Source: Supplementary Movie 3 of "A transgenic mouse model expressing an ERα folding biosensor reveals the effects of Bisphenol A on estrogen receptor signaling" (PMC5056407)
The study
The authors made transgenic mice (FVB background) expressing, under a CAG promoter, the estrogen receptor α ligand-binding domain (G521T mutant, designed not to bind endogenous estradiol) between two halves of firefly luciferase. A ligand that refolds the domain should bring the halves together, giving light from D-luciferin.

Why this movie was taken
It appears to belong to the dynamic imaging of known ligands (raloxifene, estradiol, DES, 4-hydroxytamoxifen). Anaesthetised mice received D-luciferin continuously by tail vein; after 5 min of infusion, 1 µg of ligand was injected under the skin, and images were taken every 5 s for 30 min. Two mice lie side by side; which ligand or control each received is not stated. Grey is the photograph of the mouse; colour is bioluminescence, blue low to green high (p/sec/cm²/sr; bar 5.91e4 to 3.94e5). No clock or length scale is printed.

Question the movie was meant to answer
Where does light come from in each mouse, and how do its position and strength change over time?

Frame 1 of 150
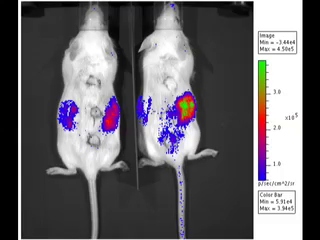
Each mouse carries a split firefly luciferase joined through the ERα ligand-binding domain, expressed widely from the CAG promoter. When a ligand settles into the pocket, the domain's helices, helix 12 in particular, should rearrange and bring the luciferase halves together, so that they oxidise D-luciferin using ATP and oxygen and emit light. The G521T change is meant to keep endogenous estradiol from doing this. Continuous tail-vein luciferin should limit substrate swings, letting the experiment ask where and how fast a subcutaneous ligand folds the sensor.

Both mice already emit light, mostly from two patches in the flanks at mid-trunk. If we are looking at their backs, as the apparent ears suggest, the kidneys are plausible sources: they are well perfused and take up and excrete luciferin. The left mouse is moderate on both sides, stronger on one. The right mouse is strongly one-sided, reaching the top of the scale there, with weak light over the lower trunk and along the tail, perhaps near the infusion route.

This may be baseline complementation without ligand, or an early response; the frame cannot tell. Sensor level, luciferin delivery and tissue depth all shape brightness, so the mice's difference is not yet evidence of different ligand binding.

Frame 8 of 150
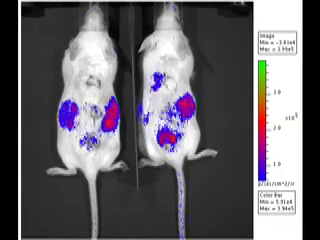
Light emission is being redistributed within the right mouse, with its flanks losing more than its trunk gains. Its bright flank fades steadily from the top of the scale to little more than a third of it, losing over half its output, and its weak flank shrinks. Meanwhile the diffuse glow over the lower trunk strengthens into a compact source, and a new weak patch emerges and grows in the upper trunk. Above-threshold light in this animal falls by roughly a quarter overall, yet the opposite local trends argue against a purely uniform change in luciferin supply.

The growing sources lie beside marks along the midline. If these are injection sites, ligand may be folding sensor in nearby skin cells first; local luciferin delivery, or clipped fur transmitting more light, could also contribute. The left mouse shows a fainter version around its lower and middle marks, with its flanks nearly steady.

Fading flanks could reflect luciferin leaving well-perfused tissue. The lower-trunk light now looks like a separate source, rather than part of the infusion route I suggested earlier, while the tail stays weak.

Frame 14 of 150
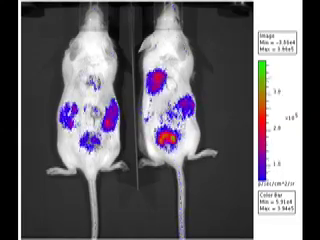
The right mouse now opens a second strong light source while its lower-trunk source levels off. The upper-trunk patch, weak before, brightens and fills in to nearly mid-scale. The lower-trunk source climbs to about 3.2e5, some three-quarters of the scale, then changes little; one brief apparent peak coincides with a change in the display scale. Its flanks keep fading. A rise completed within part of a 30-minute session suits sensor already in the cells being folded, without new protein synthesis. Ligand spreading beneath the skin could do this, but so could luciferin slowly reaching poorly perfused skin.

The left mouse follows a weaker, later version: its flanks, which I called nearly steady, are now also fading, by about a quarter; the lower midline source strengthens, and faint light appears at the upper mark. This shared shift favours a common cause, perhaps luciferin redistributing from kidney-rich flanks, or ligand given to both animals. The right mouse's upper source lies beside the midline mark, so thinned fur there cannot simply explain it.

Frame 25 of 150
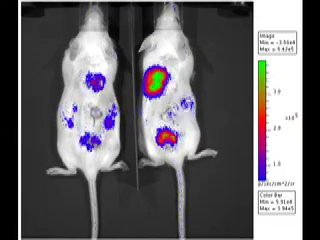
Light production is now concentrating in the upper trunk of both mice, so the two midline-region sources have separated in behaviour. In the right mouse the upper source climbs continuously past the top of the scale. Two bright foci within it merge into one core, while the area above threshold grows by about half and its total output nearly triples. The cells already emitting are therefore gaining active luciferase, while neighbours at the edge cross the threshold; light is not sweeping across the skin. The lower-trunk source meanwhile plateaus, then begins to dim and shrink slightly.

The left mouse repeats this weakly: its upper patch fills in and its lower patch roughly holds. Flanks keep fading in both, nearly to threshold on the right.

Luciferin shifting from flanks to skin generally should have raised both sources, so this divergence weakens that explanation on its own. A local factor is likelier, perhaps ligand reaching more sensor from a nearby subcutaneous depot, with the lower source already past its own peak. Locally delayed luciferin delivery remains possible, and without knowing the treatments, ligand folding is still unproven.

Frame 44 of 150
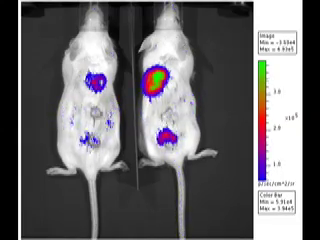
The upper-trunk source of the right mouse has stopped gaining active luciferase and passes a broad peak: its saturated core fills out slightly, holds, then shrinks to about half, mostly from its tailward end, and the apparent image maximum falls from about 5.7e5 to 4.9e5. Its outline barely changes, so output is falling within the same cells.

The lower-trunk source dims steadily from about three-quarters of the scale to less than half. The right flank is almost dark, and the left mouse's flanks and lower patch also break up, while its upper patch holds.

Light therefore turns over in sequence: the flanks were already falling when first seen, then the lower trunk declines, then the upper trunk. Such timing suits a local supply, of luciferin or ligand, reaching and leaving each tissue at its own rate. Decline across both mice could also include a shared limit such as falling luciferin, with ligand clearance or luciferase product inhibition contributing, but a shared limit alone would not stagger the peaks. Loss of sensor protein seems less likely, since the upper patches persist.

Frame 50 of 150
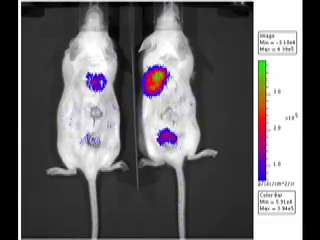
The right mouse's upper-trunk source is losing active luciferase output while its emitting area stays almost the same. The image maximum falls from roughly 4.9e5 to the low 4e5 range, and the saturated core retreats from its tailward end to the headward focus. Falling output across a fixed area fits the same cells each emitting less, rather than light moving to new tissue. The lower-trunk source dims by a similar fraction, a little under a fifth.

In the left mouse, both flanks brighten together over two frames, then fade over the next four almost to nothing, so the flank decline I described was not steady. A paired rise and fall through several successive images is more than single-frame flicker, and suggests a shared supply, perhaps a small luciferin or blood-flow pulse through the kidneys, although light so near threshold exaggerates its size. The midline patches show no such pulse: the lower one fragments while the upper one dims slightly. They may therefore be supplied more slowly. The right mouse's flanks already lie below threshold, so a matching pulse there could not have been seen.

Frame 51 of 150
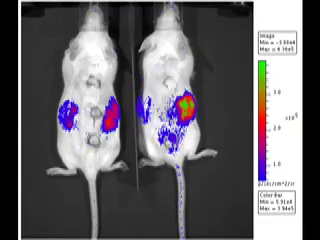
Neither mouse has shifted its light back to the flanks here: the recording has almost certainly restarted. The same flank patches, speckled lower trunk and faint tail signal described at the start return in a single step, while the upper-trunk sources vanish from both animals. Luciferase, luciferin and folded sensor could hardly clear from one tissue and recreate the earlier pattern in another at once, so this is not a second response.

The biological sequence therefore ends one frame earlier, and this restart sets its beginning beside its end. In both mice, flank light present at the outset is almost lost, and a dark upper trunk becomes the strongest source. In the right mouse, the brightest light is similar at both ends, near 4e5, so the main net change is in which tissue emits.

Thirty minutes at 5 s would need about 360 images, not 50, so the series shown is thinned or partial and its spacing is uncertain; the rises and falls can be ordered but not timed in minutes. Ligand folding and luciferin delivery remain unresolved.

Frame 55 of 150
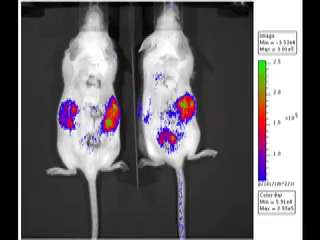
The right mouse's flank again loses light output while its trunk gains it; this is the replay, so it clarifies the onset but is not a second, independent response. A display change here that the first showing lacked indicates that the replay samples the same recording at slightly different moments. The bright flank declines from the first frame, its peak falling by about 40%, from about 3.9e5 to 2.3e5, and the weak flank thins. Meanwhile cells beside the lower mark emit more, filling a compact source before faint light first appears near the upper mark. The tail signal also becomes briefly denser, which could mean luciferin is accumulating generally in skin, not only ligand acting locally.

The left mouse's flanks change little: their apparent jump coincides with the display top dropping from 3.94e5 to about 2.5e5, while the threshold stays at 5.91e4. Faint light does newly cross that threshold around its lower mark. Its flanks do not share the right mouse's early fall, so supply or sensor response probably differs between animals.

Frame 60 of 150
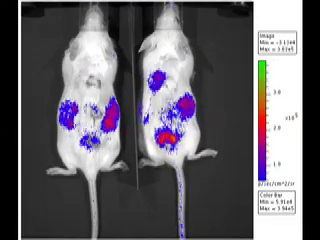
Cells in the trunk of both mice are gaining luciferase output while the flanks lose it, and the onset is staggered. In the right mouse, the lower-trunk source brightens steadily and clearly overtakes the flank, while scattered light beside the upper mark fills into a compact patch whose centre then intensifies. The left mouse's lower midline light follows, growing from specks into two small patches beside its mark; its upper mark stays dark. The flanks' abrupt dimming is mostly the display top returning to 3.94e5. After that, the flanks of both mice decline by a similar amount, about a fifth, so the flank loss is now shared between the animals.

The tail light stays sparse while the trunk sources grow, which weakens my suggestion that luciferin was accumulating generally in skin. Local arrival of ligand, folding sensor already present, would fit better, but slow local luciferin delivery could produce the same delays. As this is the replay, it refines the order of onset without adding an independent response.

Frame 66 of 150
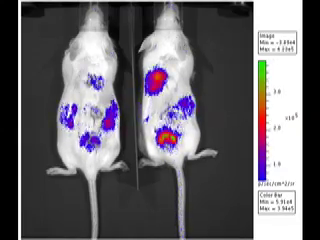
Cells in the upper trunk are now gaining luciferase output fastest, while the lower trunk approaches its plateau. In the right mouse, the upper source more than doubles, from just over 1e5 to between 2.5e5 and 2.8e5, first widening and then intensifying at its headward focus. The lower source gains no area; its peak rises from about 2.7e5 to 3.4e5 and then levels off, well up the scale.

The left mouse follows the same order, lower then upper: its lower patches fill in, then light appears and spreads at its dark upper mark. Its flanks now clearly dim, as does the right mouse's remaining bright flank, each losing between a third and a half. A ligand acting mainly through the blood might be expected to brighten well-perfused flanks too, so opposite trends favour local ligand delivery or luciferin redistribution. The shared order suggests a common supply geometry, but cannot separate these two.

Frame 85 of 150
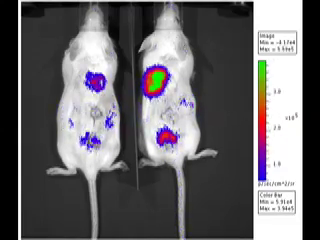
The cells of the upper trunk gain luciferase output quickly, then reach a steady level while every other source loses light. In the right mouse, the two upper foci merge into a core above the display top, and the total output of the source more than doubles before holding. The core passes the display top progressively over about six frames, while the area above threshold grows by about a third. Both core and outline then stay nearly fixed, so supply of active sensor and substrate there probably roughly balances loss. That mouse's flank meanwhile fades gradually to a remnant.

The left mouse's upper patch also fills in and stabilises, but more weakly. The lower trunk loses about a third of its output on the right and fragments on the left, so luciferin or ligand is not failing everywhere at once. The middle marks develop no bright source, and the scattered light beside the right one disappears. In a sibling movie of this study, each mouse has two marks and only one lights up, so a silent mark could be an injected control or inactive compound and does not argue against an injection-site reading; it also does not prove one.

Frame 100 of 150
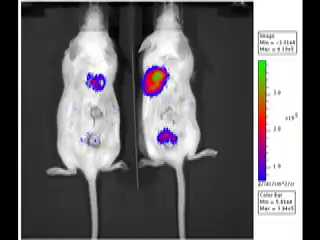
Luciferase output is now falling in every source of both mice, ending the balance between supply and loss that I inferred in the right upper trunk. There, the image maximum drops from about 5.6e5 to 4.2e5, about a quarter, and the core shrinks towards its headward focus, while its outline contracts only slightly. The right lower trunk loses more, about 40%, and the left upper patch dims by a quarter or less.

A shared limit, such as falling luciferin, could contribute, as could ligand clearance or luciferase product inhibition, but the unequal losses mean that local supply or sensor response must differ as well. Sources already close to the 5.91e4 threshold would seem to disappear first, as the remnant of the right flank does, followed by the left flanks and lower patch, which are nearly lost at the end. Part of the apparent tissue sequence may therefore reflect detection, though the right lower source began falling before the upper one with both well above threshold.

The left flanks again rebound together for a few frames before vanishing. This is the same replayed data, so my luciferin or blood-flow pulse gains no independent support, but its return over several frames makes random flicker less likely.

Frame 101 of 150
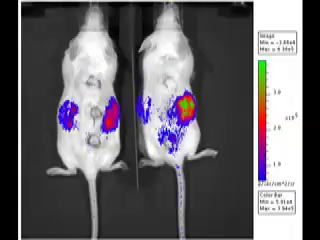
The recording has restarted again, so the mice have not switched their light back to the flanks; the third pass adds no independent response. Flank, lower-trunk and tail light return in one step in the pattern of the two earlier starts, and both upper-trunk sources vanish.

Setting end beside start does show that the right mouse's upper trunk is a separate emitting tissue. Its source lies across the midline from the flank that was brightest, with dark skin between, so one cell population loses output while another gains it, and light does not travel between them. The lower trunk also changes form, from scattered light around its mark and towards the tail base to a compact patch headward of the mark.

The right tail's faint signal, present at the start and absent at the end, would fit falling luciferin delivery, but it is near threshold. Ligand folding remains unproven.

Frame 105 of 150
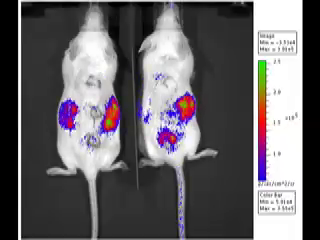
The right mouse's flanks lose luciferase output while its lower trunk gains it, and the third pass shows how evenly this runs. The brighter flank's peak falls steadily from about 3.9e5 to 2.3e5, roughly 40%. The weaker flank thins to fragments, as a similar proportional loss near the threshold would produce, so both probably respond to one shared change, such as luciferin leaving well-perfused tissue.

The lower source grows from just under 1e5 to almost 1.9e5 at its brightest, as an arch around the headward side of its mark; faint light then appears beside the upper mark. The tail signal does not fade and briefly becomes denser, so failing infusion is an unlikely cause of this early flank loss. The arch fits a local skin source, with ligand or luciferin arriving around the mark, though the mark may hide light beneath it.

The left flanks hold, their apparent brightening being mostly the lowered display top, while specks appear around the lower mark and, fainter, the middle one. These are the same replayed data, so ligand folding remains unproven.

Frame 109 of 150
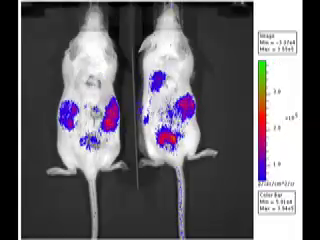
The cells of the right mouse's two trunk sources gain luciferase output together, the upper catching up from a later start. Beside the upper mark, scattered light fills into a compact patch, first headward and then tailward, and its centre rises to about 1e5. The patch grows from a few specks as it thickens, so cells across this area cross the threshold at different times; gradual in-place gain or ligand spreading tailward would look alike here.

The lower arch keeps its shape while its brighter limb strengthens, its peak rising from about 1.9e5 to 2.5e5, and overtakes the flank, which falls by nearly a third. An uneven local supply of ligand or luciferin would explain the persistent limb. The mark could also be blocking light inside the arch: in a sibling movie of this study, light surrounds a mark that stays dark at its centre, so the arch's form is weak evidence about supply.

The left mouse gains only small clusters around its lower mark and specks at the middle one. Its flanks ease by about 15%, their sudden dimming being mainly the restored display top. This is still replayed data.

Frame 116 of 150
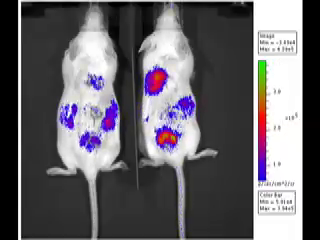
Luciferase output is now rising fastest in the cells of the right mouse's upper trunk, more than doubling from about 1.1e5 to 2.5e5 or above. The patch widens first and then intensifies at its headward focus, so gain within the same cells takes over from new cells crossing the threshold. In the lower arch, whose peak climbs from about 2.5e5 to 3.3e5 and nearly levels off, the weaker limb brightens until two foci flank its centre. That softens my "persistent limb": both sides respond, one simply later, as an uneven local supply of ligand or luciferin would produce.

In the left mouse, specks appear at the upper mark while the right upper source climbs, and the lower patch about doubles. Flanks dim by nearly half in both mice. This shared timing favours a common change, such as luciferin redistribution, although ligand given to both would also fit. It is replayed data, not independent support.

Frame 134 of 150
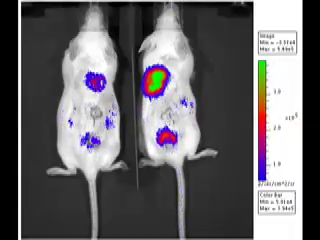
The upper-trunk cells of both mice reach their highest luciferase output and hold it while the flanks and lower trunk decline. In the right mouse, the headward focus passes the display top first, then a smaller tailward focus joins it in one core. Total output more than doubles over several frames and flattens, while the area above threshold widens by about a third, so most of the gain is in cells already emitting. The left upper patch fills in and levels off at nearly the same time, but far dimmer. Shared timing with unequal strength suggests similar delivery kinetics acting on different amounts of local supply, sensor or overlying tissue.

The right lower arch loses its brightest foci and about a third of its output, the left lower patch thins, and all flanks shrink to fragments. If luciferin is falling generally, something local must be offsetting it in the upper trunk, such as later arrival of ligand or luciferin. This remains replayed data, so ligand folding is unproven.

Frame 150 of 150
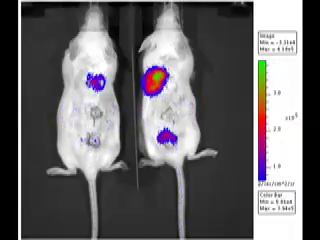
The upper-trunk cells can no longer hold their luciferase output, so every source in both mice is now falling. In the right mouse, the image maximum drops from about 5.5e5 to 4.2e5 and the core withdraws towards its headward focus while the outline loses only about a tenth, so the same cells are emitting less. Its lower arch loses a larger fraction, about 40%, and its flank goes dark. The left upper patch dims by about a fifth, while its lower patch shrinks to specks.

Falling luciferin is a plausible shared contributor, with ligand clearance or product inhibition possible too. Unequal losses, and the right lower source having turned over before the upper one with both well above threshold, mean that local timing also differs.

The left flanks dip, recover together over several frames and then vanish, while the equally faint lower patch does not follow. A flank-specific supply, such as kidney blood flow, could do this; random flicker is less likely, although the threshold exaggerates it.

Light therefore ends mainly in the upper trunk, having begun in the flanks. This is the third showing of one recording, so ligand folding remains unproven.

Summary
Both mice carry a luciferase split around the ERα ligand-binding domain. Light should require a ligand-folded sensor plus luciferin, ATP and oxygen, although some halves may pair without ligand. The movie is one recording shown three times, 50 frames per pass (starting at frames 1, 51 and 101), without a clock; the passes match in every trend but sample slightly different moments, so they are not independent. If a pass spans 30 min evenly, frames are about 36 s apart, but that is a guess.

At the start, both flanks emit, most strongly one flank of the right mouse. Flank output falls overall while the lower trunk brightens, reaching a plateau in the right mouse around frames 13–21, near 3.2e5. Its upper trunk first lights around frame 6, surges around frames 10–25, and holds a broad peak, near 5.6e5, around frames 27–37. It then falls to about 4.2e5 by frame 50, with little change in outline. The left mouse follows the same order more weakly. By the end the flanks are almost dark and the upper trunk dominates both animals. During the rise, new cells cross the threshold as others brighten; during the fall, the same upper-trunk cells mostly emit less.

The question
Partly answered. Position and order are clear. Light starts in the flanks (frame 1), rises beside the lower mark, then beside the upper mark (frames 6–25; replayed at 66), and late on every source declines (frames 44–50; replayed at 150). The right mouse has much brighter trunk sources than the left, and the middle marks never develop a bright source in either.

The cause is not answered. Treatments are unstated, there is no identified vehicle control or pre-injection image, and luciferin delivery was not measured. In a sibling movie of the study, one of two marks on each mouse lights and the other stays dark, which fits marks being injection sites with different contents, but it does not say what was injected here. The flank light may come from the kidneys: another mouse with a CAG-driven firefly luciferase cassette also gave D-luciferin light around the kidney (PMC10533401). The trunk light may come from skin, but surface images cannot prove depth. Ligand folding is plausible, not shown.

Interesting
1. The trunk sources turn over separately: the right lower source declines while the upper one is still rising, and late on it loses about 40% when the upper loses about a quarter. If the three marks are injection sites, different ligands, doses or a vehicle could explain this, including the dim middle mark. Sequence certain; cause uncertain. Test by exchanging compounds between sites, and with mice expressing intact luciferase.

2. The flanks dim while the trunk brightens, and the left flanks briefly rise together for several frames near the end. Luciferin supply to well-perfused tissue, perhaps kidney, could explain both, or constitutive complementation being lost there could explain the trend. Trend certain; mechanism a guess. Test by measuring luciferin in blood and tissue, with vehicle-injected mice and ex vivo imaging of kidney and skin.

3. The right upper source lies beside its mark, and the lower one arches around the headward side of its mark. Ligand may spread along a subcutaneous plane, or the marks may block light, as in a sibling movie where light surrounds a dark mark. Shape fairly certain; cause open. Test with a co-injected fluorescent tracer and an unmarked site.

